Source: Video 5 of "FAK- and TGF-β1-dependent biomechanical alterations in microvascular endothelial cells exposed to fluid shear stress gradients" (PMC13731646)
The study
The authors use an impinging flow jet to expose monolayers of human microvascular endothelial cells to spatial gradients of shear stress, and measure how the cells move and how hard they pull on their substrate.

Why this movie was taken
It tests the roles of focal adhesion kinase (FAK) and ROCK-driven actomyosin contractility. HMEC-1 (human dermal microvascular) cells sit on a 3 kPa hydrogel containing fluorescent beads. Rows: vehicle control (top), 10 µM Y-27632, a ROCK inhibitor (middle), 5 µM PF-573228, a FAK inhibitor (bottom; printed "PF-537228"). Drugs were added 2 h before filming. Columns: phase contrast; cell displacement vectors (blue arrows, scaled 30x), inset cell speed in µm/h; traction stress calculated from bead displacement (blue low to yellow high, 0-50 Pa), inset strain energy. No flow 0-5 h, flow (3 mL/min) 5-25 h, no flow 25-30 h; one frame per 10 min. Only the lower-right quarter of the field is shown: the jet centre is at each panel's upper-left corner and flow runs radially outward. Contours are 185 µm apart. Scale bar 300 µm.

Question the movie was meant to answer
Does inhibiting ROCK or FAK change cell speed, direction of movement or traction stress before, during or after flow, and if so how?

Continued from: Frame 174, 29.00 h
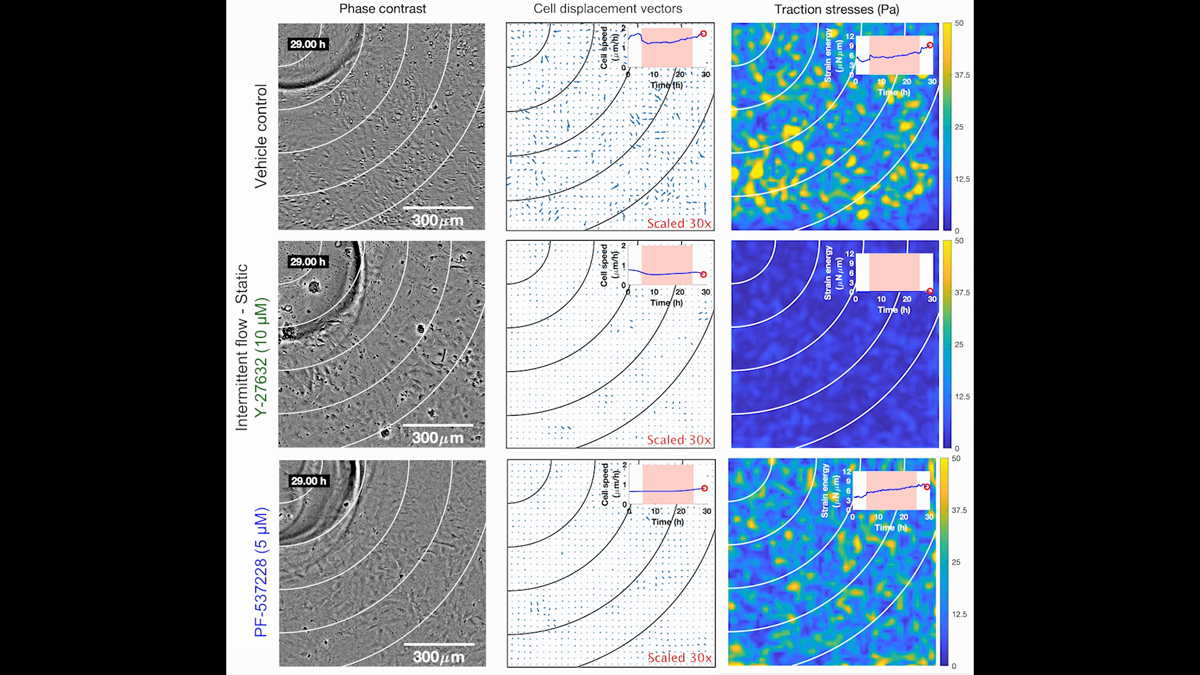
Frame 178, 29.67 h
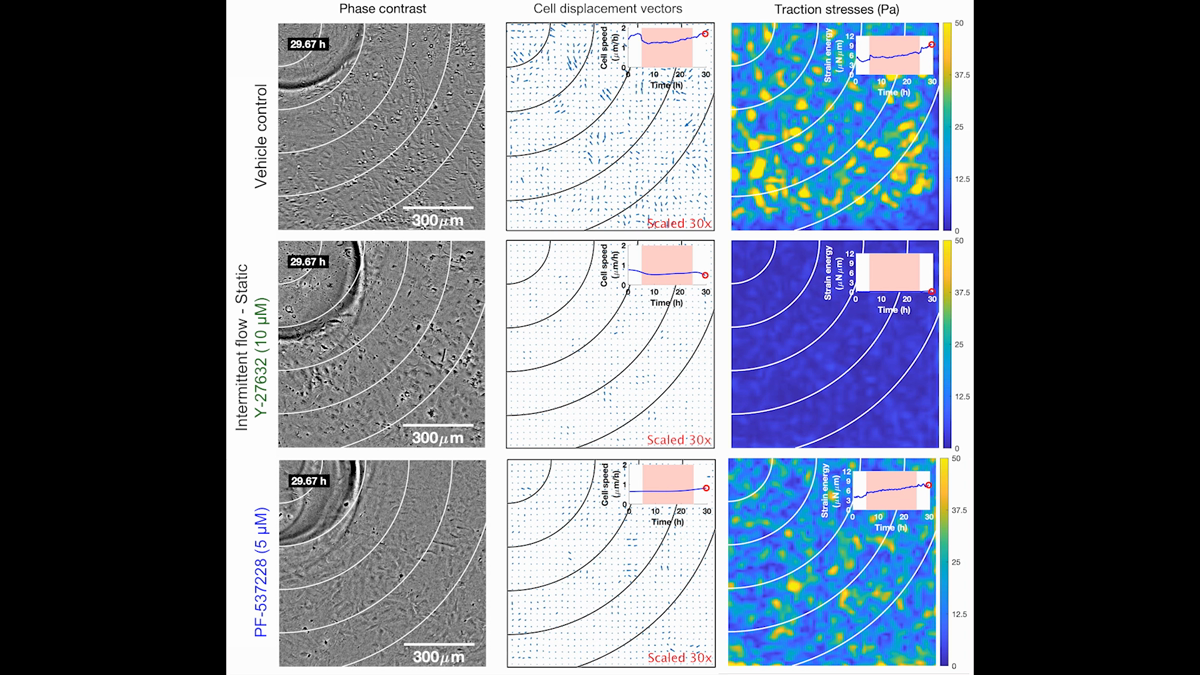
The control cells reach the last minutes of filming still at their highest contractile level, with strain energy near 9 to 9.3 and speed near 1.7 µm/h, so the flow-off response persists for almost five hours. Adhesion groups keep trading load: strong traction gathers just beyond the fifth contour by 29.33 h and stays strong, and a site between the third and fourth contours enlarges. Displacements remain mixed in direction.

FAK-inhibited cells recover their recent loss of pull, with strain energy returning to about 7.8. The earlier "stop climbing" was therefore only a dip, and slow drift or waning inhibition remains possible. Still, they show no abrupt flow-off step. Their branching traction group splits into compact sites while one near the third contour strengthens, at about 0.8 µm/h.

ROCK-inhibited cells remain nearly traction-free near 0.5 µm/h. Several rounded bodies above them vanish together between 29.33 and 29.50 h, probably loose cells or debris displaced by a fluid disturbance, with no traction response.

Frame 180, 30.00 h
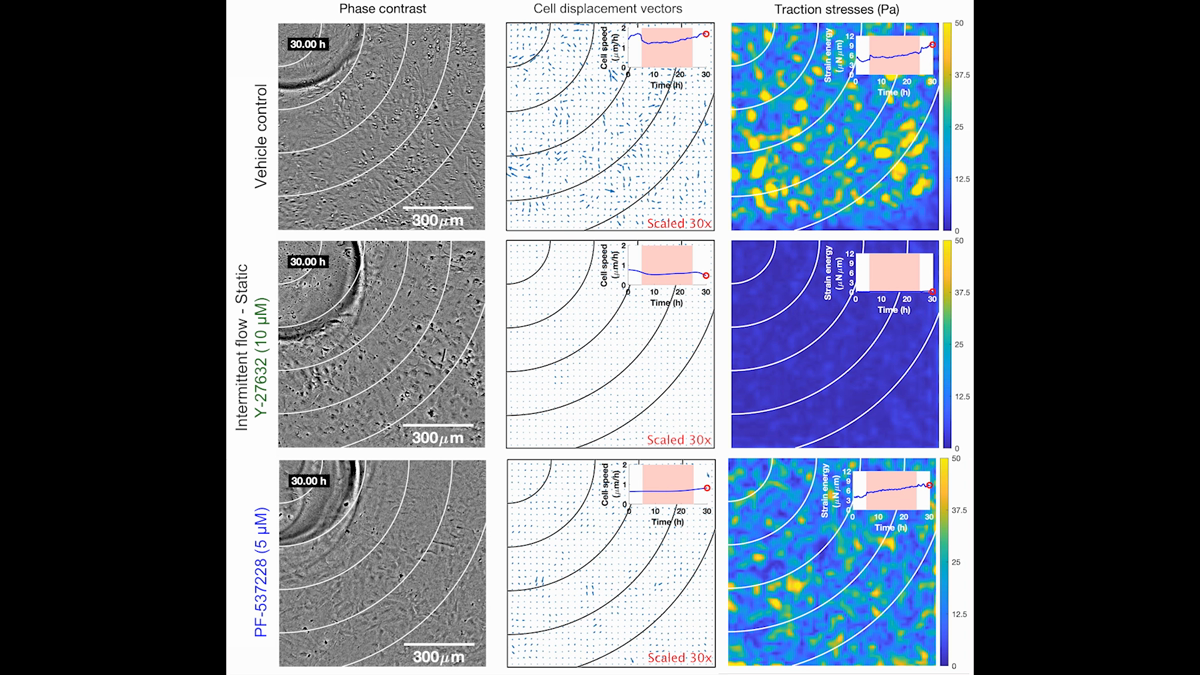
The control layer ends filming without losing its extra strain energy, which stays near 9 at about 1.7 µm/h, so five hours without shear have restored pre-flow speed but not pre-flow tension. Strong outer traction divides into compact sites as adhesion groups reload, and displacements stay mixed in direction. FAK-inhibited cells hold about 7.8 and 0.8 µm/h, keeping a site near the third contour while another near the fourth strengthens. ROCK-inhibited cells remain nearly traction-free near 0.5 µm/h.

Over the whole movie, ROCK activity appears necessary for measurable pull at every stage, although movement continues without it. FAK inhibition spares much of the force and its gain at flow onset, but cells stay slow and lack the slowing at flow onset and a lasting force step after flow stops. Direction separates the treatments differently. Under flow, far-travelling control cells gained a modest net bias toward the jet, against the shear, and lost it when flow stopped. ROCK-inhibited cells gained a bias too, from about 7.5 h, and kept it. FAK-inhibited cells never did. FAK may therefore link the shear cue to steering through adhesions, while full contractility is not essential for it, though single layers limit this conclusion.

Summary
Endothelial cells pull on the gel through actomyosin linked to integrin adhesions, with ROCK sustaining myosin activity and FAK signalling at adhesions. At rest (0-5 h), control cells moved at 1.5-1.7 µm/h with strain energy of about 4-5 µN·µm. As flow began at 5 h, strain energy stepped to about 6 and cells slowed to about 1.2 µm/h by 7.5 h. Speed and pull then crept upward together, reaching about 1.5 µm/h and 6.7 by 24.3 h. After flow stopped at 25 h, strain energy stepped to about 8.3 and reached about 9 by 30 h, while speed returned to 1.7 µm/h.

ROCK-inhibited cells stayed nearly traction-free and moved at 0.5-0.8 µm/h. FAK-inhibited cells kept substantial traction, which rose from about 4 to 7.8, yet moved at only 0.6-0.8 µm/h. Under flow, control and ROCK-inhibited cells gained a net bias toward the jet, against the shear; FAK-inhibited cells did not. In control and FAK-inhibited layers, traction sites repeatedly appeared and faded, some within 20-60 min and others lasting hours, probably as adhesions and actomyosin loaded and released.

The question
The movie answers in large part. Traction: ROCK inhibition nearly abolishes it before, during and after flow (0.17, 9.83, 26.00 h); FAK inhibition spares it and its rise at flow onset (5.33, 9.83 h), but gives only a small, brief bump when flow stops. Speed: both inhibitors at least roughly halve it for most of the movie, and the FAK-inhibited layer lacks control's slowing under flow.

Direction: single displacement vectors look random, but net paths do not. Of cells travelling more than 8 µm within successive windows of about 2-3 h, control under flow gave about 366 inward and 250 outward moves, having shown no inward lean before flow (43 to 64) and none after (57 to 55). ROCK-inhibited cells, even before flow (74 to 77), went inward 569 to 248 from about 7.5 h to the end of flow and kept leaning inward afterwards (95 to 48). FAK-inhibited cells stayed undirected under flow (95 to 115). FAK activity therefore seems needed for upstream movement and full contractility does not. There is one layer per condition, no film before drug and no unflowed control in this movie. Features, not whole cells, were followed, and the same following in another flowed layer of these cells from this study found no inward bias, so the strength of the bias in different treatments should not be compared closely.

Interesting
1. Cells with almost no measurable pull still work their way upstream, while strongly pulling FAK-inhibited cells do not. Steering may depend on FAK-regulated adhesion turnover more than on force. Migration of endothelial cells against flow is known from developing vessels (PMC4798962). Confidence is moderate for the bias and low for its cause. Replicate layers, FAK knockdown and paxillin imaging with nuclear tracking would test it.

2. Tension and speed separate. Control cells regain pre-flow speed at about twice the resting strain energy, while FAK-inhibited cells with similar pull during flow move at about half control speed. Adhesion turnover may limit speed more than force does. I am confident of the dissociation, but not its cause. Paxillin photobleaching would test it.

3. Force steps up when shear starts and again when it stops, so control cells may sense the change. Confidence is low to moderate: the images of all layers shift bodily at both switches, even the ROCK-inhibited layer changes by about 0.5-1 Pa, and in the quarter shown control traction returns to its late-flow level within about two hours of the stop although total strain energy stays high. Repeated on-off cycles, bead-focus controls and myosin light-chain phosphorylation would separate biology from offset.

